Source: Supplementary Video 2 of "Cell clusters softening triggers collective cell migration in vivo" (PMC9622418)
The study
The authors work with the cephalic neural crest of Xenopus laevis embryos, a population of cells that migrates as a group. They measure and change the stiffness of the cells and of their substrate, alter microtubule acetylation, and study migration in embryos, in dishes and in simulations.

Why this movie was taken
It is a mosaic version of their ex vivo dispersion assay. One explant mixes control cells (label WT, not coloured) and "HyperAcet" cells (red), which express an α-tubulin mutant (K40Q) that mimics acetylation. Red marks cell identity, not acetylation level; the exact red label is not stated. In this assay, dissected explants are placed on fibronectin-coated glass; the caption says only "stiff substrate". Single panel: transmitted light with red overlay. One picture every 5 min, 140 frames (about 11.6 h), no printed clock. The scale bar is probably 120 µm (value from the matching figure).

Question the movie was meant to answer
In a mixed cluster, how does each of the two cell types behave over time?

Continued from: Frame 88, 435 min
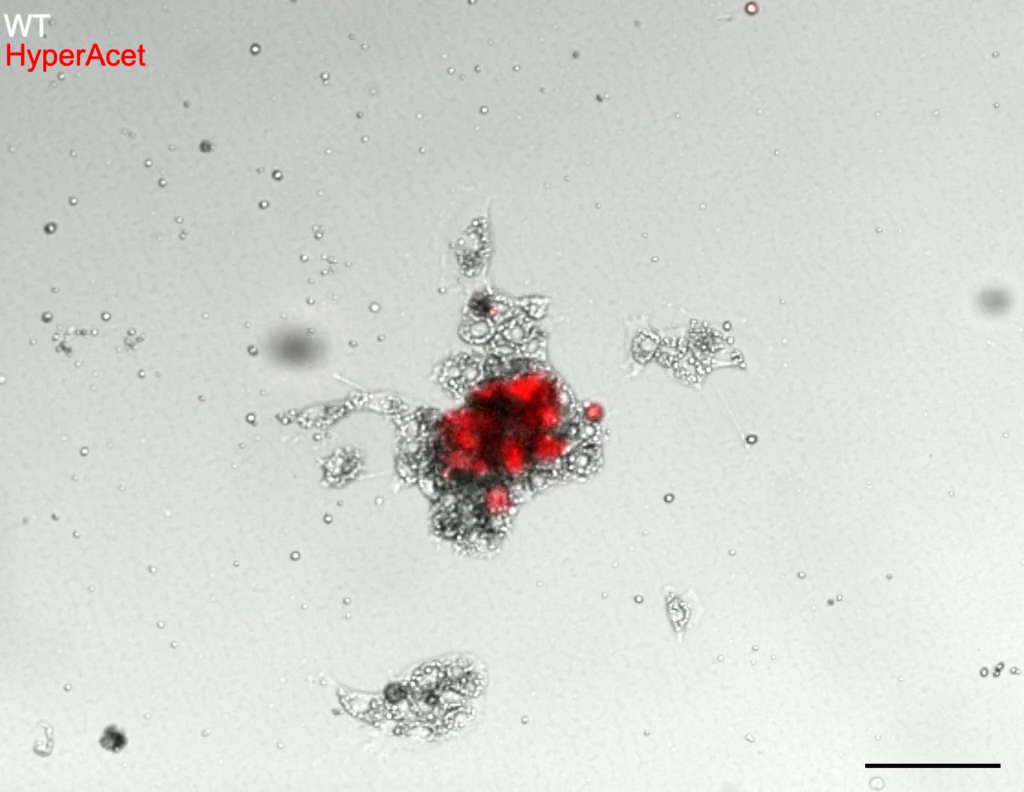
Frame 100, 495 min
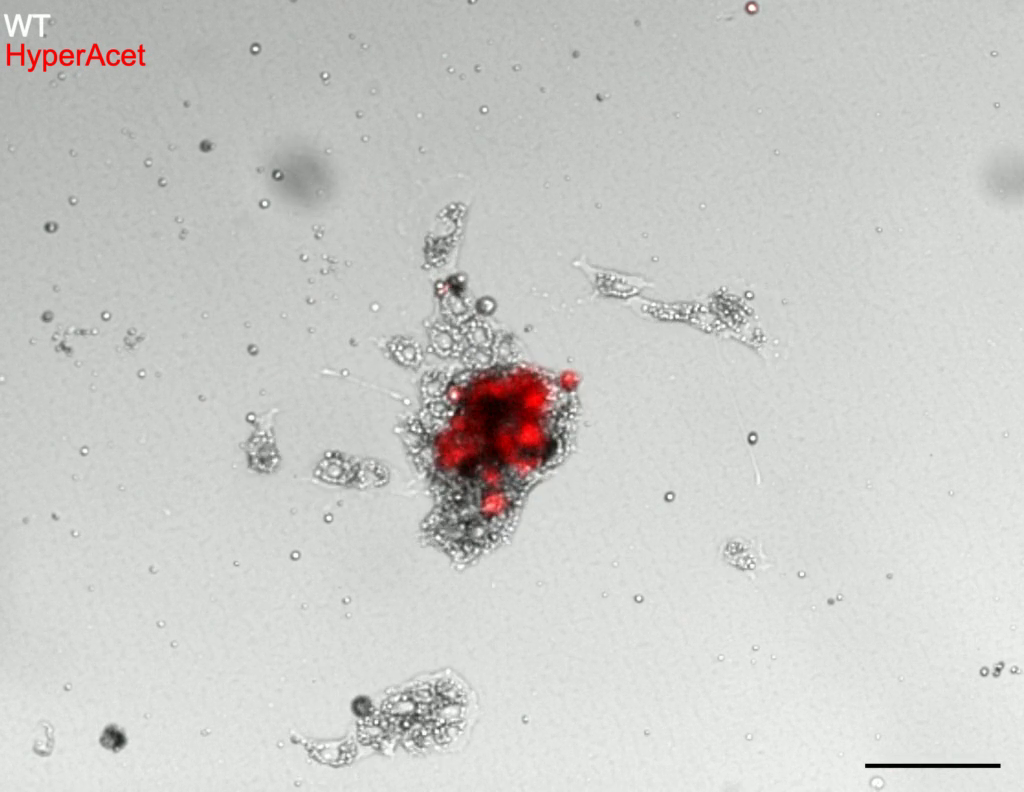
The unlabelled cells are dispersing faster, and they part after first reassembling. The freed cell meets the neighbouring arm around 445 min, and together they form a chain by 465–475 min. The chain has separated from the mass by about 485 min, apart from possible fine processes. By 495 min it has split into a single cell and a pair roughly 30 µm apart, so these junctions fail soon after the link to the mass. Contact inhibition could produce this delayed separation after an adhesive encounter.

The former arm cluster stretches from about 115 to 180–200 µm as an end cell pulls outward, and the lower group also extends a narrow end cell. Once compact, such groups can therefore loosen again. The lone migrating cell covers another 75 µm, about 1.3 µm/min, without neighbours nearby.

The K40Q core remains cohesive and now lies close to one rim, where the rounded body still does not spread. An unlabelled cell right beside that body reaches out over open substrate between 445 and 475 min and is then drawn in, so the place allows protrusion but the K40Q body makes none. The lower patch stretches briefly toward the core, but no K40Q cell clearly leaves.

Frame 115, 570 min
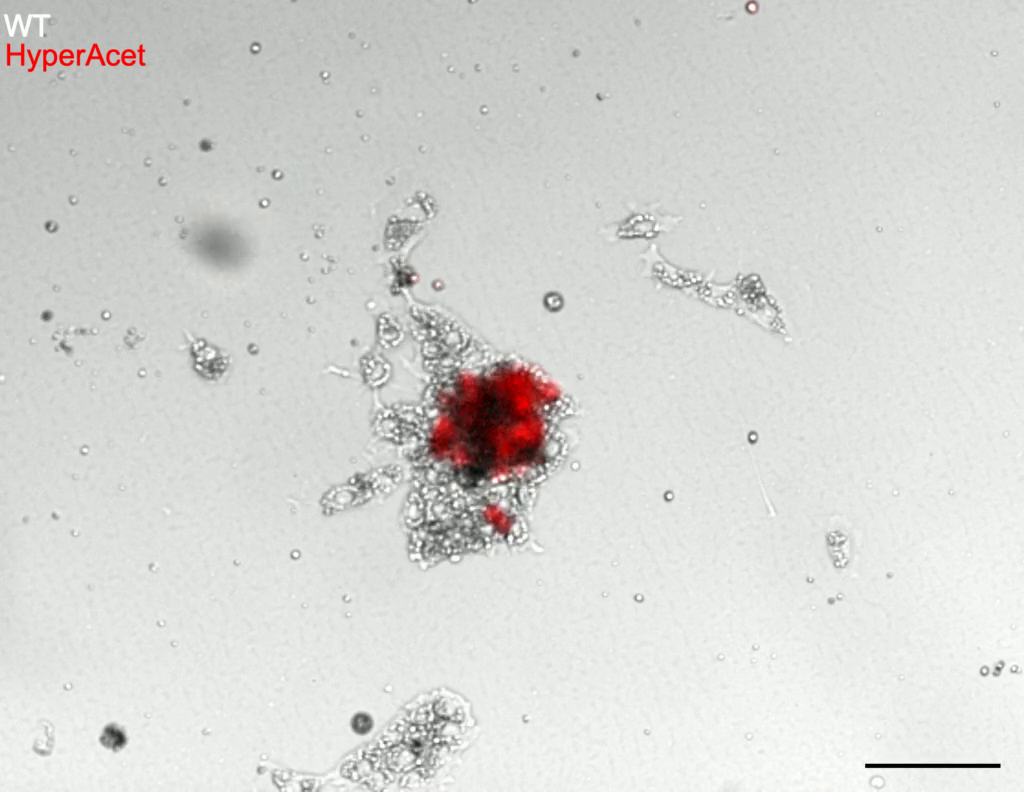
The unlabelled cells are still moving between solitary and collective states. The recently separated pair turns back and touches the main mass by about 520 min, while its former companion travels roughly 90 µm away at about 1.2 µm/min, matching the other lone migrant. The same break can therefore lead to escape or return, perhaps depending on each cell's polarity and nearby contacts, with co-attraction another possible influence. In the former arm cluster, the end cell rounds up on a thin tether that has almost failed by 570 min.

Around the core, unlabelled cells loosen further: the lower sheet flattens from about 560 min, and slits open along the upper flank until some cells are joined only by narrow bridges, probably through traction against weakening junctions.

The K40Q core stays cohesive and similar in area. The rounded rim body settles back against it by 530–545 min instead of leaving. The lower patch stays round until 560 min, then elongates within the thinning sheet, so K40Q cells can probably deform there, yet none disperses.

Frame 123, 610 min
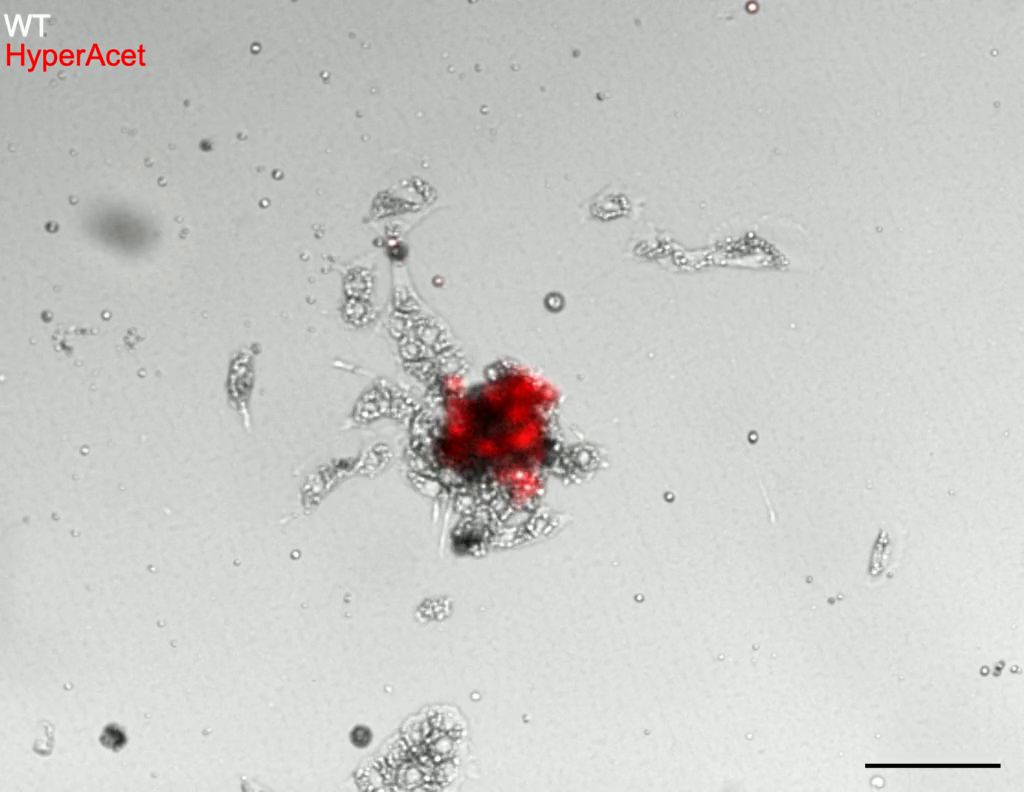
The unlabelled cells are stripping away from the core as links fail on several sides. On the upper flank, a bridge thins by 585 min and parts by 590 min; its lower cell springs back to the mass while the outer two cells round up and stay paired, as expected when a tense junction fails. A corner cell of the lower sheet stretches out on a narrow neck by 595 min, is free by 605 min and lies about 50 µm away at 610 min. The sheet then draws in, leaving straight strands, probably retraction fibres still anchored to fibronectin. The distant end cell's tether has also failed.

One lone migrant continues outward at about 1 µm/min, while the other repolarises and drifts back toward the explant.

The K40Q cells mostly do the reverse: the lower patch rounds up, moves about 35 µm inward and touches the core by 605 min, still bulging from it, and the K40Q territory shrinks by about a sixth. The contracting sheet may have carried the patch, or K40Q cells may cohere more strongly. The long-lived rounded body sinks into the upper rim, while from about 590 min a second small K40Q body stands out at the base of the stream. Much of the core is now nearly bare, yet no K40Q cell leaves, further weakening confinement as the explanation.

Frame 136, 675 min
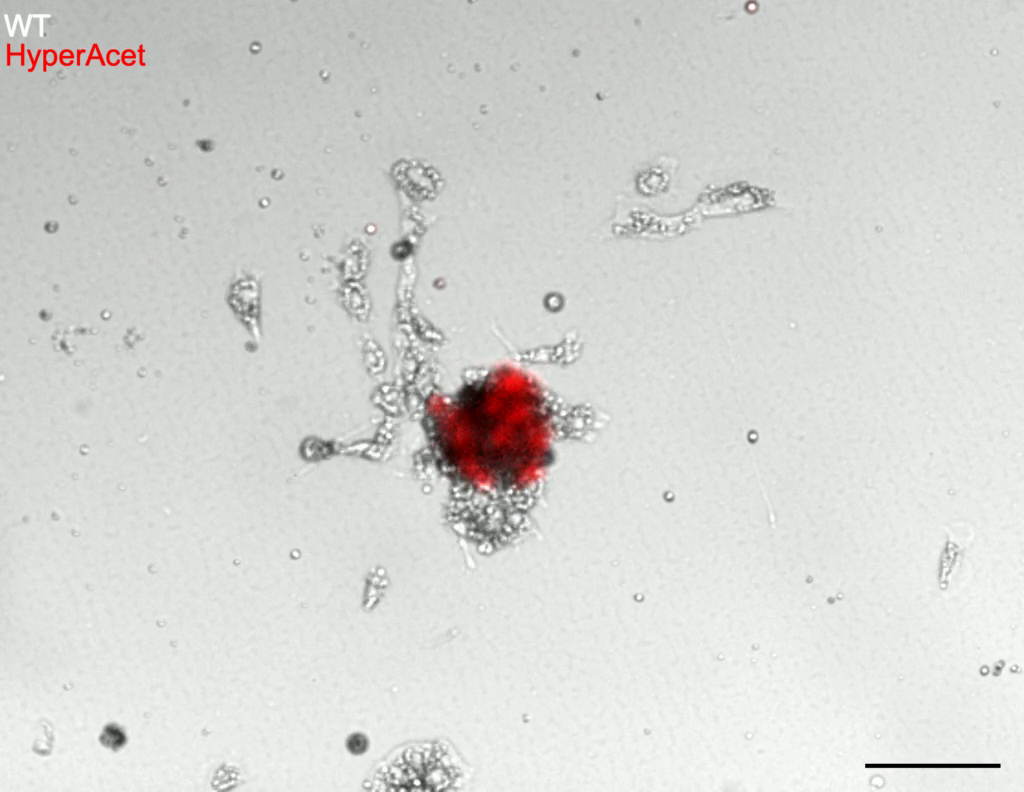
The unlabelled cells keep swapping neighbours while the K40Q core becomes rounder. Beside the core, a trio of unlabelled cells leaves the left flank by about 625 min and joins the stream by 645–650 min. The spindle-shaped pair nearby meets them around 660 min, making a bent chain. The stream itself thins from cells abreast into a strand, suggesting that outward traction is stretching it. Another unlabelled cell peels off the upper rim from 620 min, but a stalk still ties it to the core at 675 min.

Dispersal is still reversible: a stalk of lower-sheet cells extends until about 640 min, then is drawn back into a compact lobe, probably by contraction and cell-cell adhesion. The cell that broke from the distant cluster comes back to its old group around 655 min. The outward lone migrant keeps its pace of about 1 µm/min; the returning one veers past the explant.

The lower K40Q patch still bulges at 640 min and blends into the core's outline by 655 min. The small K40Q body at the stream's base is drawn out about a cell's width from the core, held there as unlabelled neighbours rearrange, and settles back by 675 min. That favours stronger cohesion or weaker spreading in K40Q cells, without separating the two.

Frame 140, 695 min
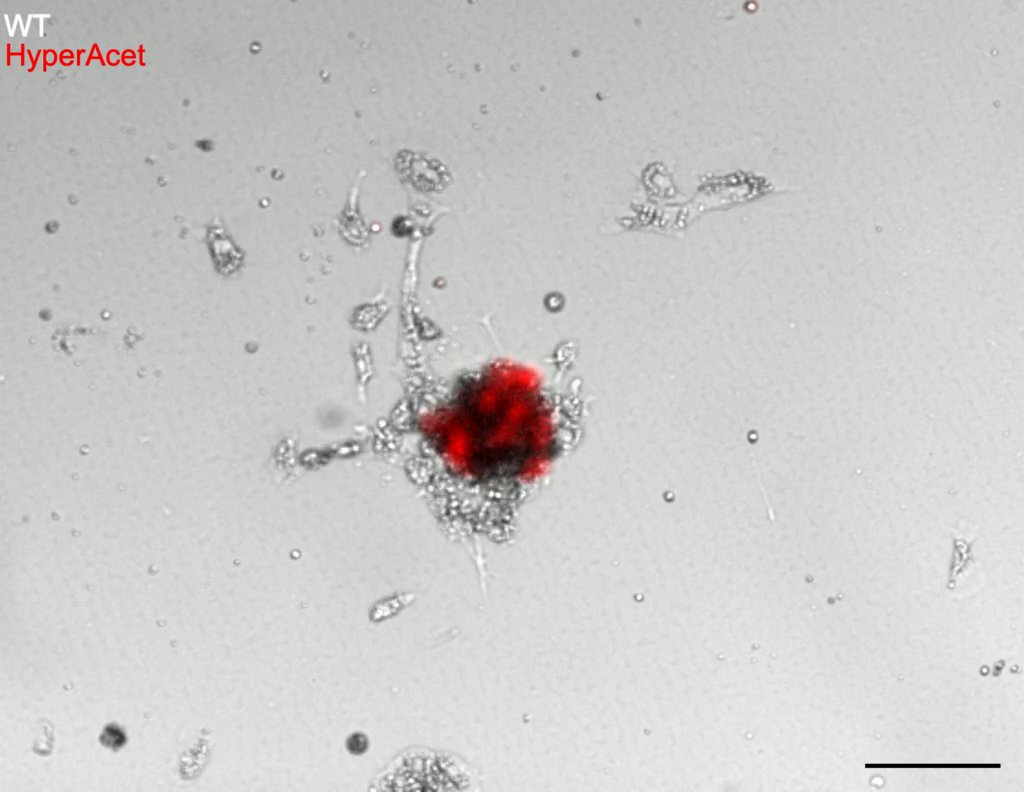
The unlabelled cells on the left flank go from chain to singles within 20 min. Three touch by 680 min, the leading one parts by 685 min and extends a long process away, and the other two separate by 695 min after the middle cell has briefly extended several processes. Contact followed by repolarisation away fits contact inhibition well. A rounded cell at the tip of the side arm re-spreads outward at 690–695 min; division is possible but not resolved. The upper rim cell keeps its stalk to the core until 685 min, then loses it and settles by the right flank.

The small K40Q body at the stream's base flattens into a blunt point on the core, so it was probably a living, deformable cell; the fate of the older rounded body, which merged into the opposite rim, stays unknown. Still, no K40Q cell has left in 11.6 h on the same fibronectin. This supports acetylation-mimicking tubulin limiting dispersal cell-intrinsically, perhaps through altered mechanics, contractility or adhesion. One explant with K40Q cells starting mostly inside cannot prove it, and some unlabelled cells also remain.

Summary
Neural crest explants disperse when traction on fibronectin, driven by protrusions, overcomes cell-cell adhesion. Here the compact cluster attached and spread over the first 45 min, with unlabelled cells leading. Until about 260 min these cells made tentative exits and returned, probably because contact inhibition was balanced by residual adhesion or co-attraction. From about 275 min the sheet split into arms. A single cell broke its strand by 300 min, a multicellular group left by 330 min and an arm's cluster by 395 min. Some last links stretched into threads; others let go between two cells. Chains later split into singles (485–495 and 680–695 min), while other cells or arms re-linked (420, 520 and 655 min). Lone migrants covered roughly 1 µm/min.

The K40Q cells rearranged and occasionally elongated but stayed together. Their territory widened to about 12,000 µm² around 260–340 min, then drew in to about 9,000 µm² by 610–695 min. A K40Q patch in the lower sheet merged with the core by 655 min. By 695 min a rounded K40Q-rich core remained, with unlabelled cells at its flanks and scattered beyond.

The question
In this mixed cluster, unlabelled control cells spread, form arms and disperse singly or in groups, whereas K40Q cells remain in a cohesive core. The contrast in behaviour is clear: at 340 min the detached group and single cell are unlabelled, and at 570 and 695 min so are all the dispersed cells in view, apart from tiny labelled specks that look like debris. The cause is only partly answered. Sharing one substrate argues for a cell-intrinsic difference, and K40Q cells stayed even when near free space. They began mostly inside (0 min), but the study's companion movie weakens that objection: an all-HyperAcet explant, with its own cells at the rim, spreads, sends out pointed arms, then withdraws them and shrinks to about 14,000 µm² by 414 min, while the control beside it grows from about 24,000 to 36,000 µm² and loosens. So such cells can grip and protrude; what they fail to do is stay spread and part. Still, some unlabelled cells also stayed here, and this is one mosaic explant without a labelled control or a stiffness measurement.

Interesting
First, the stray K40Q patch rejoined the core (570–655 min), which rounded up. This could be sorting by stronger cohesion or cortical tension, though the contracting sheet may have carried it. The all-HyperAcet explant also rounds up without control neighbours, so compaction does not need them. Confidence is moderate. Mixing labelled wild-type with unlabelled cells, and placing K40Q cells at the rim, would test sorting; N-cadherin imaging and junction ablation could separate adhesion from tension.

Second, departing groups broke their link to the mass while staying whole (320–330 and 390–395 min). The break is clear; stress concentrating at a narrow neck is a moderate-confidence guess for the first, but in the second, cells had refilled the neck before a junction at its base failed. Traction-force microscopy with labelled cadherin could show whether force rises or adhesion falls first.

Third, lone cells kept moving at about 1 µm/min without visible neighbours, one of them roughly 330 µm in six hours, so contact may start dispersal but seems unnecessary to sustain it. Confidence is moderate, from a few cells and a probable scale. Tracking isolated wild-type and K40Q cells plated singly would also show whether K40Q impairs motility itself.

